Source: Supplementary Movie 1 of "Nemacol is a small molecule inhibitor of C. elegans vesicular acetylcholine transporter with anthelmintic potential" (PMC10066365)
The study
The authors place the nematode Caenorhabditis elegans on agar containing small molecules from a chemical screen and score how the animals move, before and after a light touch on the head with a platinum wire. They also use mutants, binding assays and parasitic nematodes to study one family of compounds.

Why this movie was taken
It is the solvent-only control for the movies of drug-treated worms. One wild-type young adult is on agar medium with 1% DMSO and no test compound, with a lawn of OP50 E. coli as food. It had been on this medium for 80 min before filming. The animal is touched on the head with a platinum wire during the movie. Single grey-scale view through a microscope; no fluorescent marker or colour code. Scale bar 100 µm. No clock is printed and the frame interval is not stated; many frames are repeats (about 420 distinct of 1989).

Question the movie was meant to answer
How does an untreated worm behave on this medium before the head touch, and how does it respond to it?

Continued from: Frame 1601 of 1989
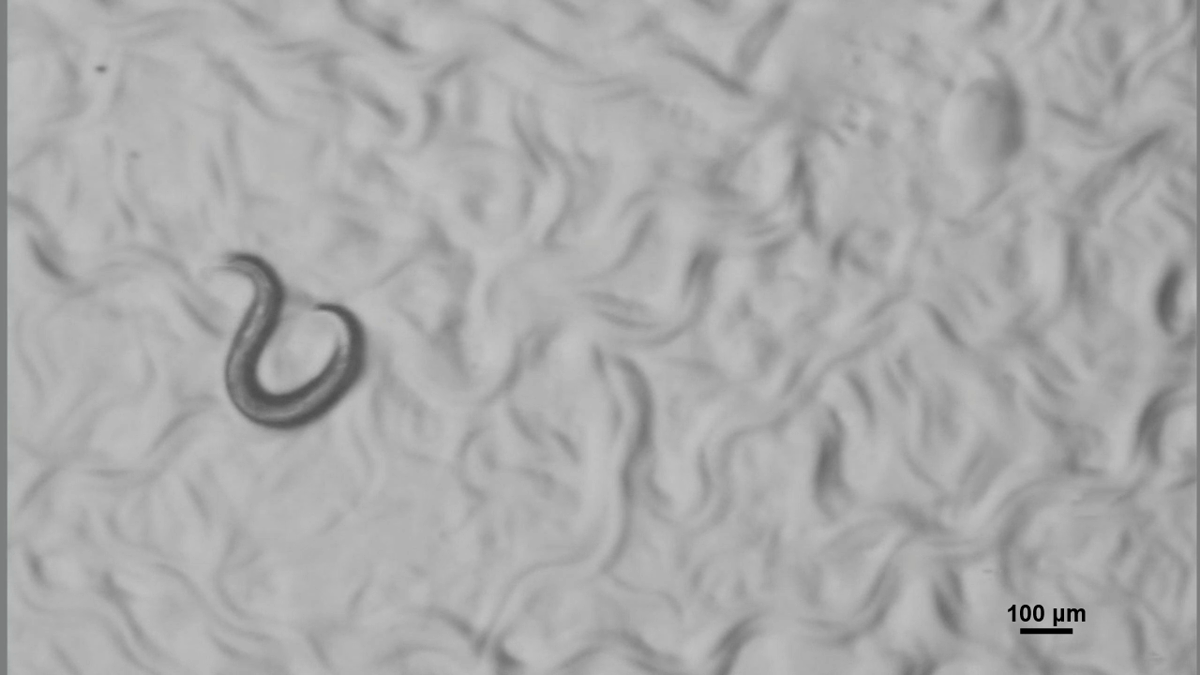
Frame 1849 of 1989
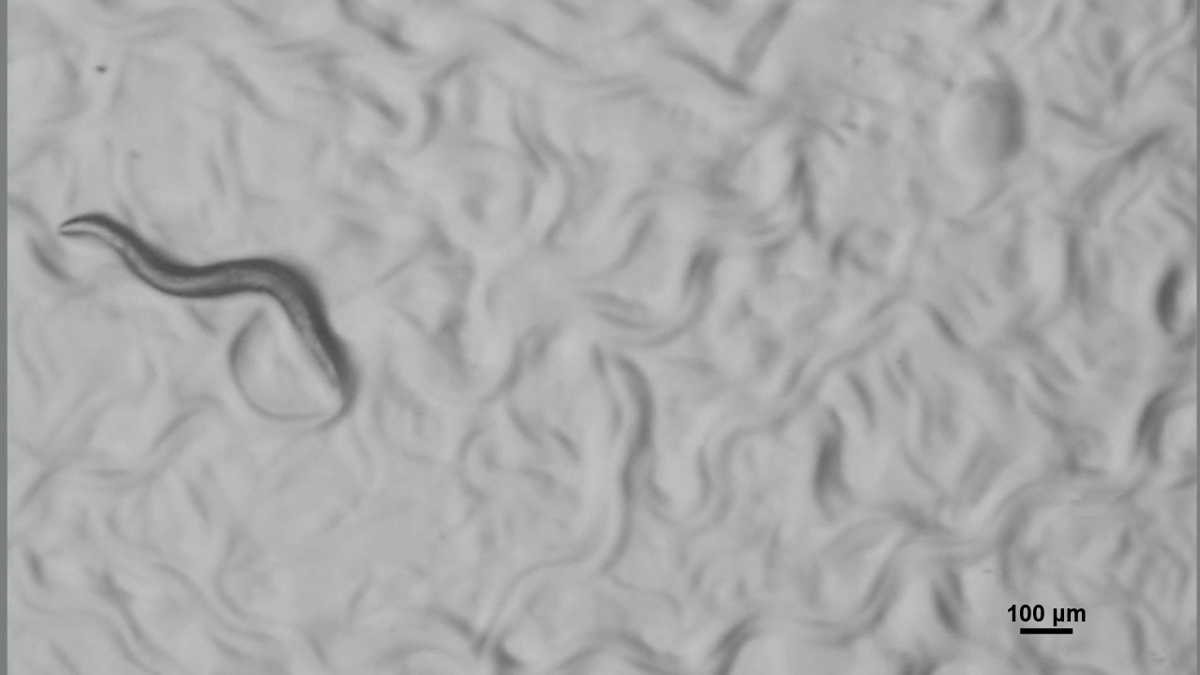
The worm completes the omega turn and escapes forward in a new direction, so command has passed from backing to the forward circuit. The head keeps bending the same way until it meets the rear body and closes a loop, while the tail is already being drawn forward along its own track. The head then crosses the tail's line just as the tail slides out beneath it, emerges on the far side, and the tail follows around behind. The deep bend stays nearly fixed on the agar, and the tail leaves a loop-shaped track. The nose now leads roughly where the tail had pointed, a change of heading of about 130–150° from the approach before touch.

The head then resumes alternating swings, completing a cycle in about 125 frames against about 230 at baseline, while the nose gains about 280 µm. Along its track the tail moves at about baseline rate or a little faster while the loop closes and at roughly 1.7 times baseline once it opens. AVB and B-type drive has probably returned with AVA released. In other work, taps and other aversive stimuli raise forward speed for up to two minutes, through FLP-20 peptides from the touch neurons in the case of taps (PMC6162336), which may explain the faster crawling. Solvent has therefore not blocked touch sensing, reversal, deep turning or recovery.

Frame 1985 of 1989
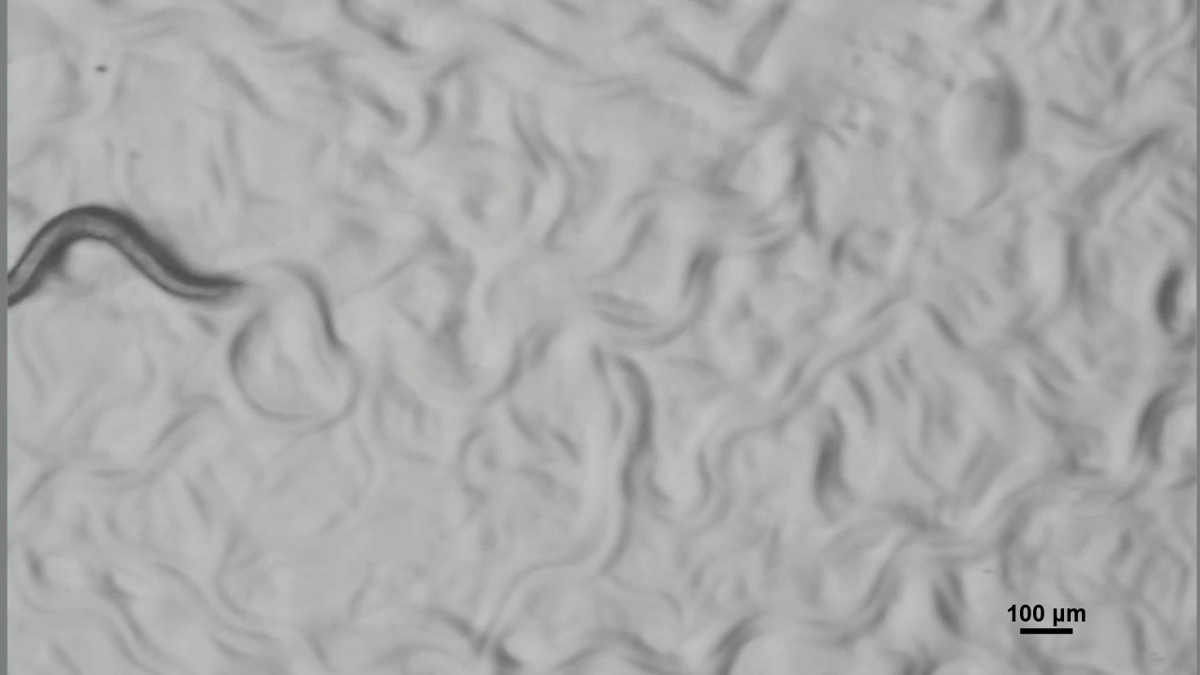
The worm maintains its forward escape and carries its front end out of view, so touch has been followed by a full change of behaviour and a return to crawling. The head swings over to one side, founding a deep bend that stays almost fixed on the agar as the neck and mid-body slide through it. The tail comes away from the loop-shaped omega track, shifting roughly 300 µm in a straight line where baseline pace predicts about 200 µm. Crawling therefore remains faster than before touch, though the faint tail tip makes this approximate.

AVB and B-type drive probably still dominates, with lasting arousal as the likely reason for the speed. No pause or new reversal appears, although the hidden head leaves the next swing unknown.

This solvent-treated animal thus crawled steadily, backed rapidly, turned and resumed forward movement. Its touch circuit and muscles work after solvent exposure, but one animal cannot show how reliable the response is.

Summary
The worm is a sensorimotor circuit driving a pressurised, muscular body: alternating dorsal and ventral contractions form bends that travel tailward for forward crawling and headward for backing. From frame 1 to about 935 it crawled forward steadily at about 1.6 µm per frame along its path, one head swing cycle per roughly 230 frames, with little slip and gentle steering near 745. A movement of the plate or view at about 801–821 did not visibly slow it. It nearly stopped for about 30 frames (937–970) with the wire blurred above it, then went on. The wire hid the head by 1021 and passed over it repeatedly without reversing it. Between 1149 and 1161 the wire pushed the neck visibly from side to side, the tail stalled, and by 1165–1173 the worm was backing. It reversed at about twice baseline pace, slackened after about 1390, and at about 1577 stopped retreating, curled its head inward and began an omega turn. By 1849 it was crawling forward on a heading turned by about 130–150°, still faster than baseline at 1985. From other work, B-type neurons under AVB drive forward movement and A-type under AVA drive backing; touch neurons, perhaps with nose sensors, probably switched command between them. No neuron was seen directly.

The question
Before touch, the solvent-treated worm crawls forward with regular, alternating bends and shows no paralysis, coiling or spontaneous reversal, and only one brief lull (frames 1–1021). After the wire pushes its head, it backs up vigorously, makes an omega turn and crawls away forward (1165–1985). The movie answers both parts clearly for this animal: touch sensing, reversal, turning and recovery all work after 80 min on solvent. It answers only partly in detail. Backing follows the first visible push by roughly 10–20 frames, but lighter contact may have come earlier beneath the wire, the force is unknown, and without a frame interval only relative speeds can be given. One animal cannot show how reliable or typical the response is.

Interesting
1. The worm nearly stopped at about 937–970, before plausible contact, yet crawled through the larger plate movement at 801–821 without slowing. Faint vibration from the hand may have reached the touch neurons, or it paused by chance. Confidence is moderate for the pause, low for the cause. Track worms through calibrated taps and sham wire approaches, comparing wild type with *mec-4* mutants.

2. The worm kept advancing through several wire passes (1021–1145), then backed once the wire visibly displaced its neck. Early passes may have missed or been too weak, or inputs may have summed toward a threshold. The order of push and backing is clear; whether the earlier passes touched is not. Apply single and repeated force-calibrated touches while imaging calcium in ALM, AVM, ASH and AVA.

3. After the turn, the worm crawled roughly 1.5 times faster than before touch by frame number (about 1700–1985). In other work, aversive mechanical stimuli raise forward speed for up to two minutes, which needs FLP-20 (PMC6162336), but local lawn texture or uneven frame repetition might contribute. Confidence is moderate for the speed, low for the cause. Track speed for minutes after touch with true timestamps on uniform lawns, including untouched controls and *flp-20* mutants.

